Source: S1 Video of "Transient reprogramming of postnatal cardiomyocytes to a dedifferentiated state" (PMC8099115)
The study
The authors use an adenovirus (Ad-CMV-MKOS) to express the reprogramming factors Oct3/4, Sox2, Klf4 and c-Myc (OSKM) in cultured cardiomyocytes from newborn rodents, and follow cell appearance, contractile activity, gene expression and cell cycle markers over up to 20 days.

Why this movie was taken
It is the control for a matching movie of OSKM-treated cells. Primary ventricular cardiomyocytes, most probably from 2-day-old Sprague-Dawley rats (the caption does not give the species), were given Ad-CMV-Null, a serotype-matched virus with an empty expression cassette, and filmed 3 days after transduction. The dose is 5 PFU/cell unless otherwise noted. The cultures were more than 80% cardiomyocytes at transduction, so some non-myocytes may be present. Single panel, transmitted light (phase-contrast appearance), 20x objective, Olympus IX83; no fluorescent marker is described, and the orange tint of some rounded bright objects is not explained. Black bars at the sides are padding. No clock or scale bar; frame interval and real duration are not stated.

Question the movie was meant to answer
What are the appearance and contractile activity of cells given the empty control virus, 3 days after transduction?

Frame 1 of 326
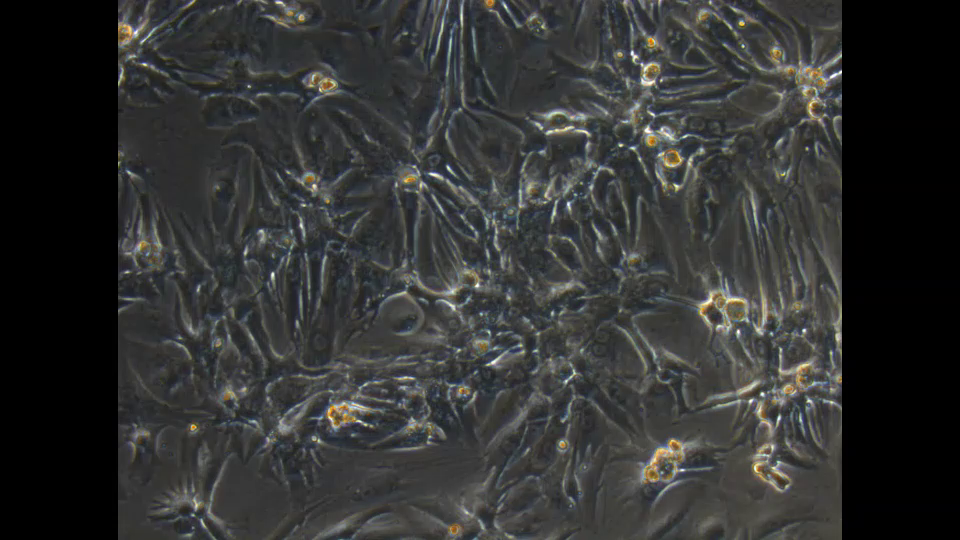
Neonatal ventricular cardiomyocytes, probably rat, have attached, spread and joined into a branching network three days after receiving the empty adenovirus. Elongated cells lie side by side in bundles that converge on dense, star-shaped foci, with thin, flat areas between them. This layout suggests that contractile cells have pulled on one another and gathered into strands. The broad, flat cells in the gaps may be some of the non-myocytes, but shape alone cannot identify them. The rounded, highly refractile cells, single or clustered on the foci, are probably dying or poorly attached.

In cultures like this, spontaneous depolarisation opens L-type calcium channels, the calcium that enters triggers more release from the sarcoplasmic reticulum, and sarcomeres shorten until calcium is pumped away. Gap junctions pass the depolarisation between neighbours, so a connected network can beat in unison.

The null virus delivers the capsid and vector without the OSKM factors, so this culture shows what infection alone does to shape and beating. The mostly attached, elongated cells argue against widespread toxicity. One still frame cannot show contraction; the test is whether strands and foci shorten and relax repeatedly, and whether they do so together.

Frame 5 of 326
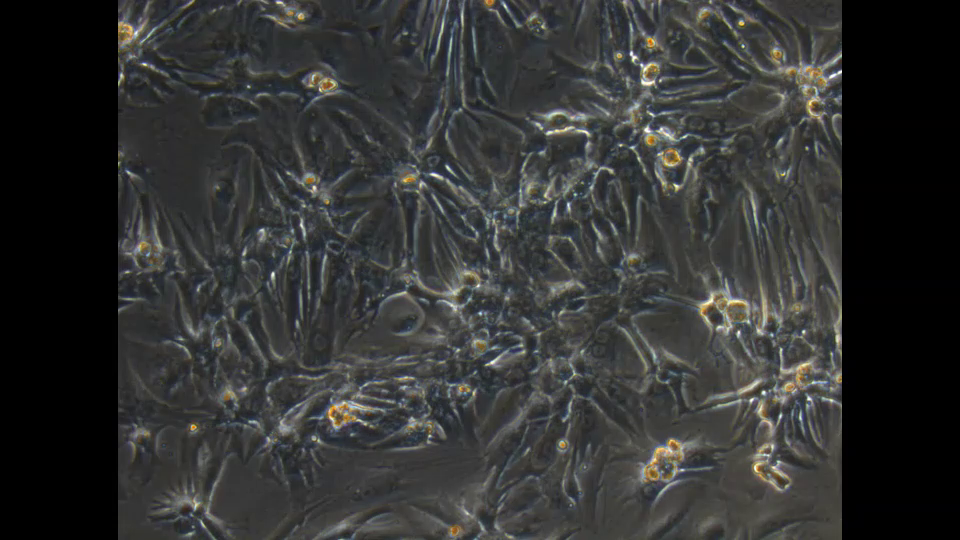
The myocytes contract together, and this frame catches them near full shortening. Between frames 3 and 4 the central focus and the other foci are pulled inward in the same step, while each was at rest in frame 1. The rounded cell on the upper edge of the central focus and the one below it are carried in opposing directions, each by less than a tenth of its diameter, so they draw closer together. At the dense focus at the foot of the long parallel strands, cells on opposite sides move toward each other. The flat cells in the gaps and the middle of the long strands hold their places, so this is contraction and not movement of the dish.

Such abrupt shortening at separate foci fits one wave of depolarisation passing through gap junctions, with calcium released in each myocyte engaging its sarcomeres. The recording shows only the movement, not the voltage or calcium, and any conduction delay is shorter than the three frames each image lasts. The rounded cells are probably passengers on the myocytes beneath them. The displacements are small, as expected for cells pulling against firm attachments and each other. One contraction does not yet show a rhythm.

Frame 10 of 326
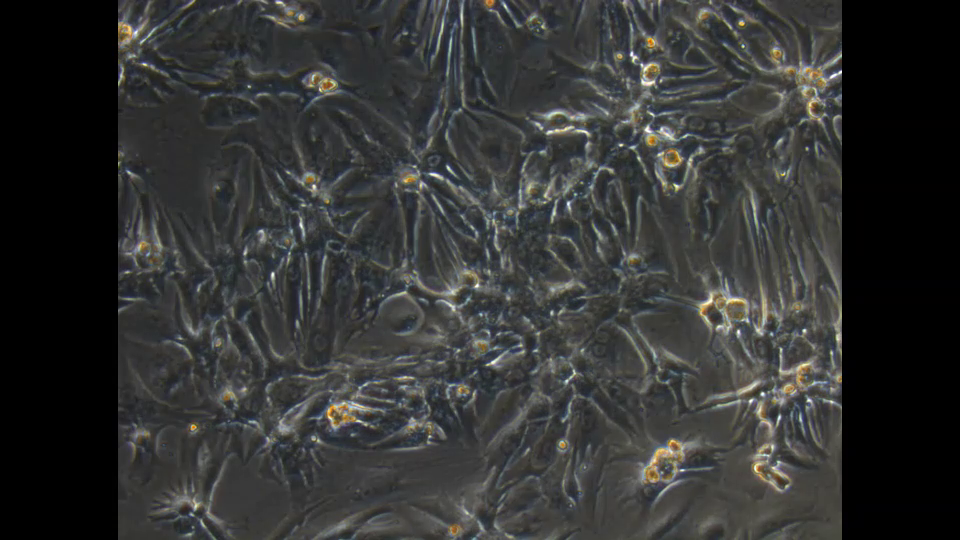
The myocytes are relaxing from the contraction seen at frame 5. The foci stay shortened for the first few frames, then most of the return comes in a single step, and by frame 10 less than a fifth of the displacement is left. The rounded cell just below the central focus makes this visible late in the interval, as it travels back toward its resting place. The other foci release over the same frames, while the flat cells and the middle of the long parallel strands stay almost fixed.

The return closes the cycle: this was a beat with full recoil, not creeping or migration. Shortening was complete within one three-frame step, whereas release takes two to three such steps. That asymmetry is typical of cardiac muscle, because calcium enters the cytosol quickly but must be pumped back into the reticulum by SERCA or out by the sodium-calcium exchanger before the sarcomeres let go. Stretched neighbours, titin and substrate adhesions probably supply the restoring pull. Regular recurrence is still untested.

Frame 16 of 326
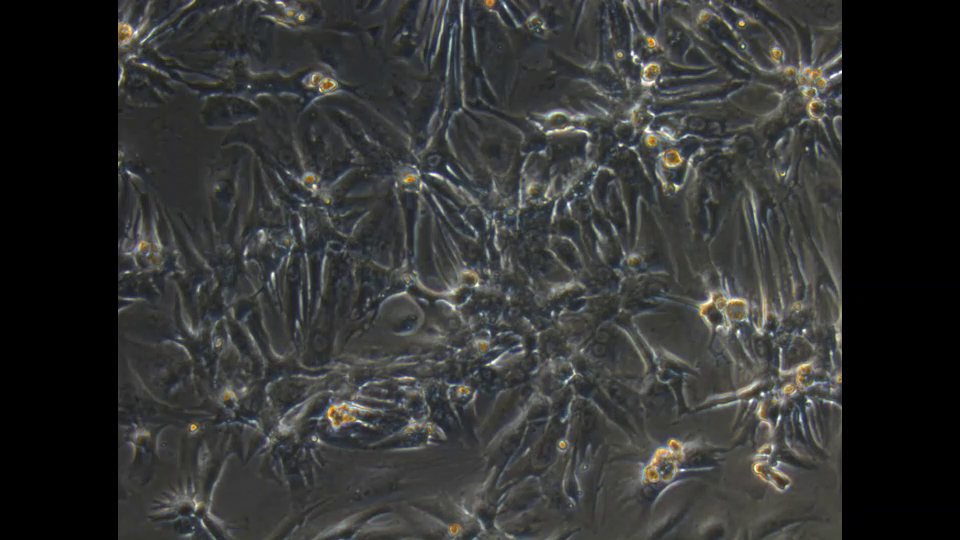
The myocytes finish relaxing and then rest. The rounded cell just below the central focus covers the last part of its return early in this interval, then it and the focus hold still through frame 16. The other foci, the long parallel strands and the flat cells are quiet too, so the rest is shared across the network.

This is diastole in mechanical terms: cytosolic calcium is presumably low and the sarcomeres are detached, while SERCA and the sodium-calcium exchanger keep it so until the next depolarisation. The foci return to the spacing they had before the beat, so the contraction leaves no visible lasting change in the strands or their attachments. The rounded cells come back with the foci, as expected of passengers gripped by the cells beneath them.

One contraction, its release and a rest have now been seen. The next contraction will show how long the cycle lasts and whether it is regular.

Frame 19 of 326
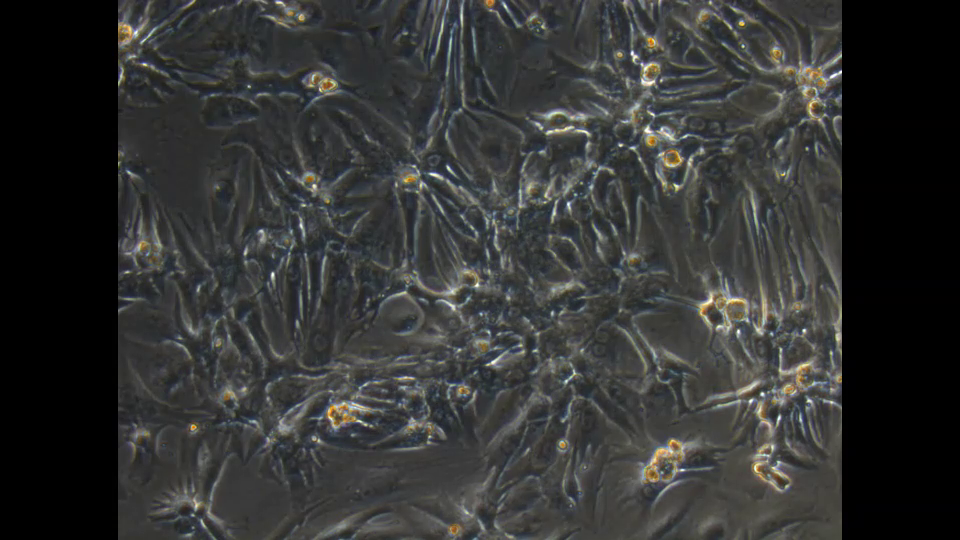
The myocytes remain at rest over these three frames. The central focus, the strands converging on it and the rounded cells riding on it keep the same spacing, and the large flat cell beside the focus keeps its outline. Any remaining differences are no larger than frame-to-frame variation.

The network is in the quiet interval between beats, presumably with cytosolic calcium low and sarcomeres relaxed. The rest began soon after frame 10 and has so far lasted about as long as the contraction and release together. The strands still look taut, because resting tension from the cytoskeleton and adhesions can hold that shape without active beating.

A short quiet stretch says nothing about whether the cells can beat, since they did so only a dozen frames earlier; it shows that they relax fully in between.

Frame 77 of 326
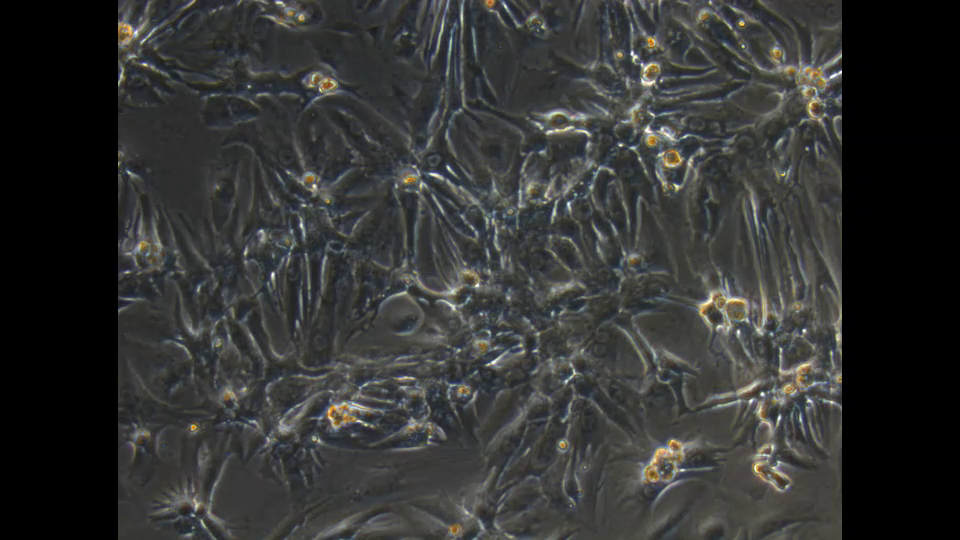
The myocytes beat rhythmically and return to the same resting shape each time. Three contractions pass since frame 19, starting about every 19 to 21 frames; the latest spans roughly frames 61 to 70, and frame 77 is again at rest. In each one the rounded cell on the edge of the central focus and the curved strand beside it are drawn into the dense focus, away from the upper focus, and then settle back. The large flat cell is tugged slightly with them.

The upper focus hardly moves, so the fan of cells between the two foci is slightly stretched during the beat. Those cells are probably held out by stronger shortening around the central focus, or contract little themselves. As calcium is removed, this stretch, together with titin and the adhesions, would help pull the shortened cells back.

The other foci contract in the same step as the central one, so the network beats synchronously at the recording's time resolution, most simply because gap junctions couple it. Neonatal rat myocytes are known to beat spontaneously, synchronously and rhythmically (PMC3440323). The middle of the distant parallel strands and the flat cells barely move. Without a clock the rate cannot be given.

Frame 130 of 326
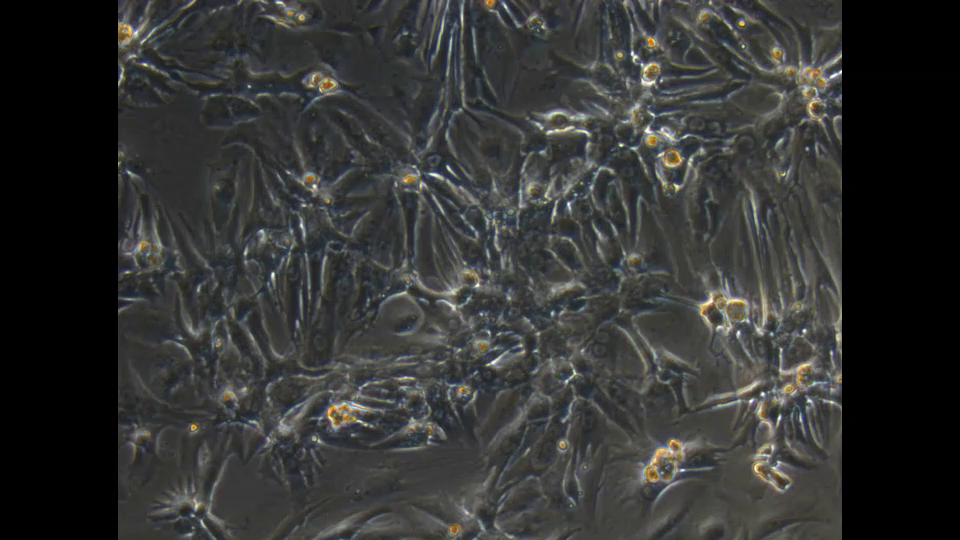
The network keeps beating and keeps its architecture. Three more contractions pass, beginning near frames 79, 96 and 115, and each is followed by full recoil. The central focus, the strands fanning from the focus above it, the large flat cell and the rounded clusters all return to their places, with no detachment, rounding or migration. Frame 130 falls in the rest after the third beat, so this image alone looks still.

The foci again contract in the same step, so the groups remain coupled or are driven by a common pacemaker that lies in or beyond the field. Intervals of about 17 to 19 frames are a little shorter than the earlier ones, which fits the spontaneous pacemaking of neonatal myocytes, where the rate can drift without any outside stimulus.

Stable adhesions and cell junctions probably hold the layout by balancing the tension across the strands at each beat. The displacements stay small, but that does not mean the force is small, since firm attachments can take it up without visible shortening.

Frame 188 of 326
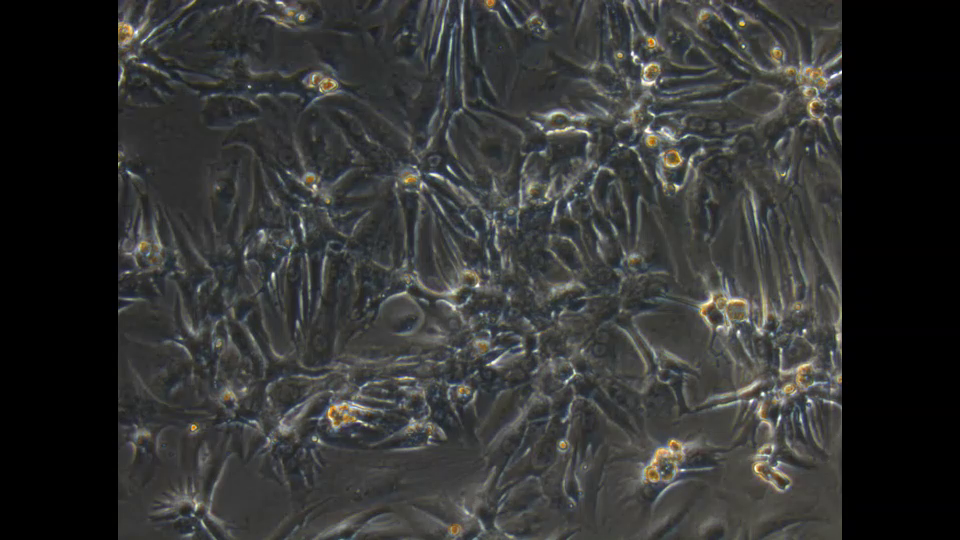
The myocytes beat three more times, with contractions beginning near frames 135, 156 and 174, and relax fully after each. The first two are about 21 frames apart and the next interval shortens to about 18, so the rhythm is regular but not fixed. Frame 188 is at rest again, with the central focus, the fan of strands and the rounded clusters back in their usual spacing.

The rounded cell below the central focus is pulled by a similar small amount each time, and the foci elsewhere move with it. Repeated shortening of constant size suggests that excitation reaches the same cells on every beat and that calcium release and sarcomeres respond alike, with no sign of fatigue, dropped beats or alternation. Slow changes in interval would then come from the pacemaking cells and not from the followers, though only a voltage or calcium recording could show where the beat starts.

No attached cell rounds up, detaches or migrates, so the culture given the empty virus sustains rhythmic work without visible cell loss.

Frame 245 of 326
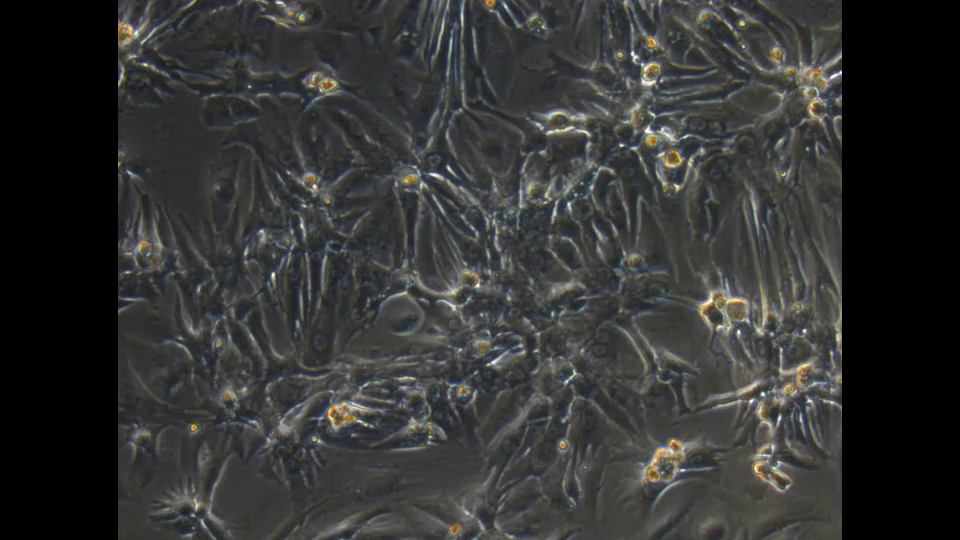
The network beats three more times, with contractions beginning near frames 192, 209 and 228, about 18 frames apart. Each pulls the foci inward together and is followed by a complete return, and frame 245 shows the resting state between beats. Shortening takes up somewhat less than half of each cycle and rest the remainder.

This is the steadiest run of short intervals so far, and the size of the movement does not change with it. The time for calcium removal therefore still seems sufficient at this rate, since the foci are back at their resting spacing before the next contraction.

The rounded clusters on the foci ride along with each beat and return to their places, so they are held by the cells beneath them, whether or not they are alive. The fan of strands and the large flat cell keep their layout, and no attached cell rounds up, detaches or migrates. The culture remains a spread, beating control after the empty virus.

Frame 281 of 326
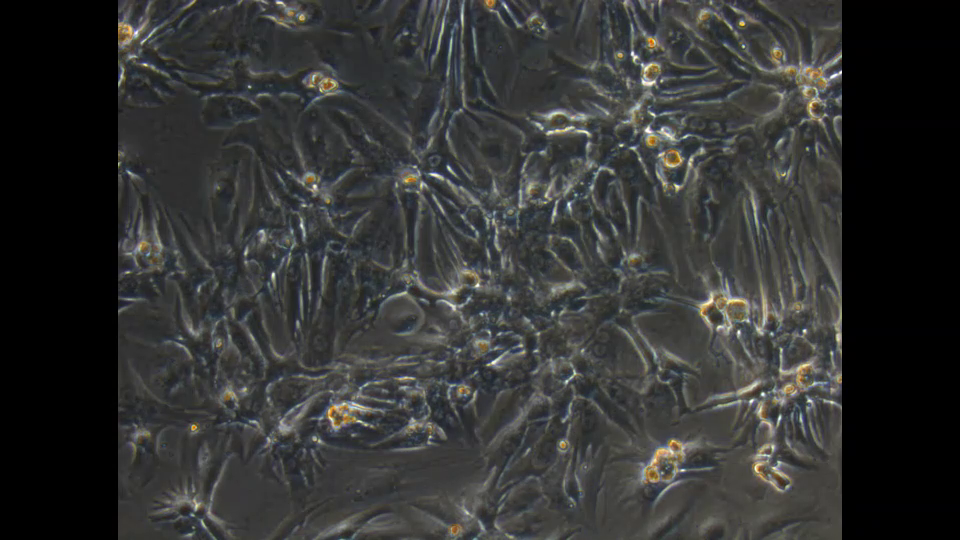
The myocytes contract twice in this stretch, beginning near frames 246 and 267, and frame 281 comes just as the second relaxation ends. The beats are now about 21 frames apart, so the rhythm has slowed slightly after the shorter intervals before frame 245. The foci still move together, and the rounded cell and curved strand at the central focus are drawn in and released as before.

A small slowing at unchanged amplitude points to a longer rest between depolarisations and not to weaker contraction. In cells that pace themselves this could come from slower diastolic depolarisation, or from a small change in temperature or medium on the microscope stage; the movie cannot tell these apart.

The foci, the fan of strands and the large flat cell hold their resting spacing, and no attached cell rounds up, detaches or migrates. Adhesions, junctions and resting tension therefore return each strand to the same length after every beat.

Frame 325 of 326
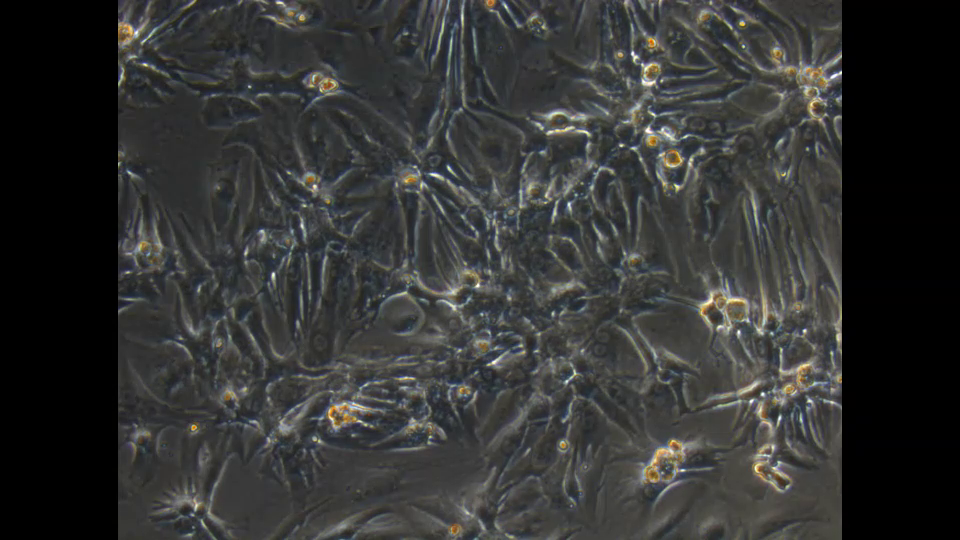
The network completes two more beats, beginning near frames 288 and 308, and rests at frame 325. The small rounded cell below the central focus and the bright-edged cell beside it are pulled sideways and return, and the foci across the field contract in the same steps. The upper focus stays put, and the large flat cell is only tugged slightly by its neighbours.

The interval is again about 20 to 21 frames, and the pull is as large as at the start, so neither the rhythm nor the contraction runs down. The middle of the long parallel strands still does not visibly shorten; their ends are drawn where they join a focus. These strands may contract against firm adhesions at nearly constant length, or include cells that do not contract.

Overall, three days after the empty virus, the cells are spread, joined and attached and beat rhythmically and together across the field, with no visible loss during filming. The movement is small, about a tenth of a cell diameter or less, and its rate in real time remains unknown.

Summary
Neonatal ventricular cardiomyocytes form an attached network of strands meeting at star-shaped foci, and the network beats throughout the movie. In such cultures depolarisation admits calcium, sarcoplasmic release amplifies it, sarcomeres shorten, and calcium removal relaxes them. Seventeen contractions recur from frame 4 to frame 317, about every 19 frames, each lasting about eight frames at half height and reversing fully. Contraction is faster than relaxation. More than half of the field moves in time with the beat, and separate foci start in the same three-frame step, so the cells are synchronous at this resolution, probably through gap junctions. Each cell moves by about a tenth of its diameter or less, but several times more than the resting variation. Frames 1, 77, 245 and 325 all fall in the rest between beats, which is why they look alike; frame 5 is near full contraction. Flat cells and the middle of the long strands stay still during beats, so this is not movement of the dish. A slow steady drift runs through the whole movie, so it is not a looped clip. No detachment or division is visible.

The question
Answered for this field. Three days after the empty virus, the cells are spread, elongated and joined, with rounded refractile cells on the foci; frames 1 and 325 show this clearly. They contract rhythmically, persistently and together across the field, as untreated neonatal rat cultures are known to do (PMC3440323). The rate in real time cannot be given without a frame interval, and force, calcium and the fraction of cells that contract actively are not shown. In the matching OSKM movie at day 3, the same tracking finds no recurring beat, only one brief movement of a few cell groups; this is one field of each, so it suggests a difference without measuring it across cultures. An effect of the virus itself needs uninfected cells.

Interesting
1. The beat interval wanders slowly: about 20 frames early, near 18 through much of the middle, and about 20 to 21 at the end. Coarse sampling alone would mix long and short intervals, not group them, so I think the drift is real if the camera kept even time. It may reflect pacemaker variability or conditions on the stage. Fast calcium or voltage imaging with timestamps would settle it.

2. During each beat the central focus is pulled away from the upper focus, which stays still, so the fan of cells between them is slightly stretched. These cells may contract less than their neighbours, or be passive. Likewise the long parallel strands move only where they join a focus. Calcium imaging combined with traction force microscopy, with and without a gap-junction blocker, would separate excitation, force and coupling.

3. Rounded refractile cells on the foci ride along with every beat and return to their places. They may be dying cells trapped there, or living myocytes that failed to spread. Their retention is clear, but their identity and viability are not. Annexin V, a membrane-impermeant DNA dye and troponin staining, compared with uninfected cultures, would test this and any contribution of the virus.

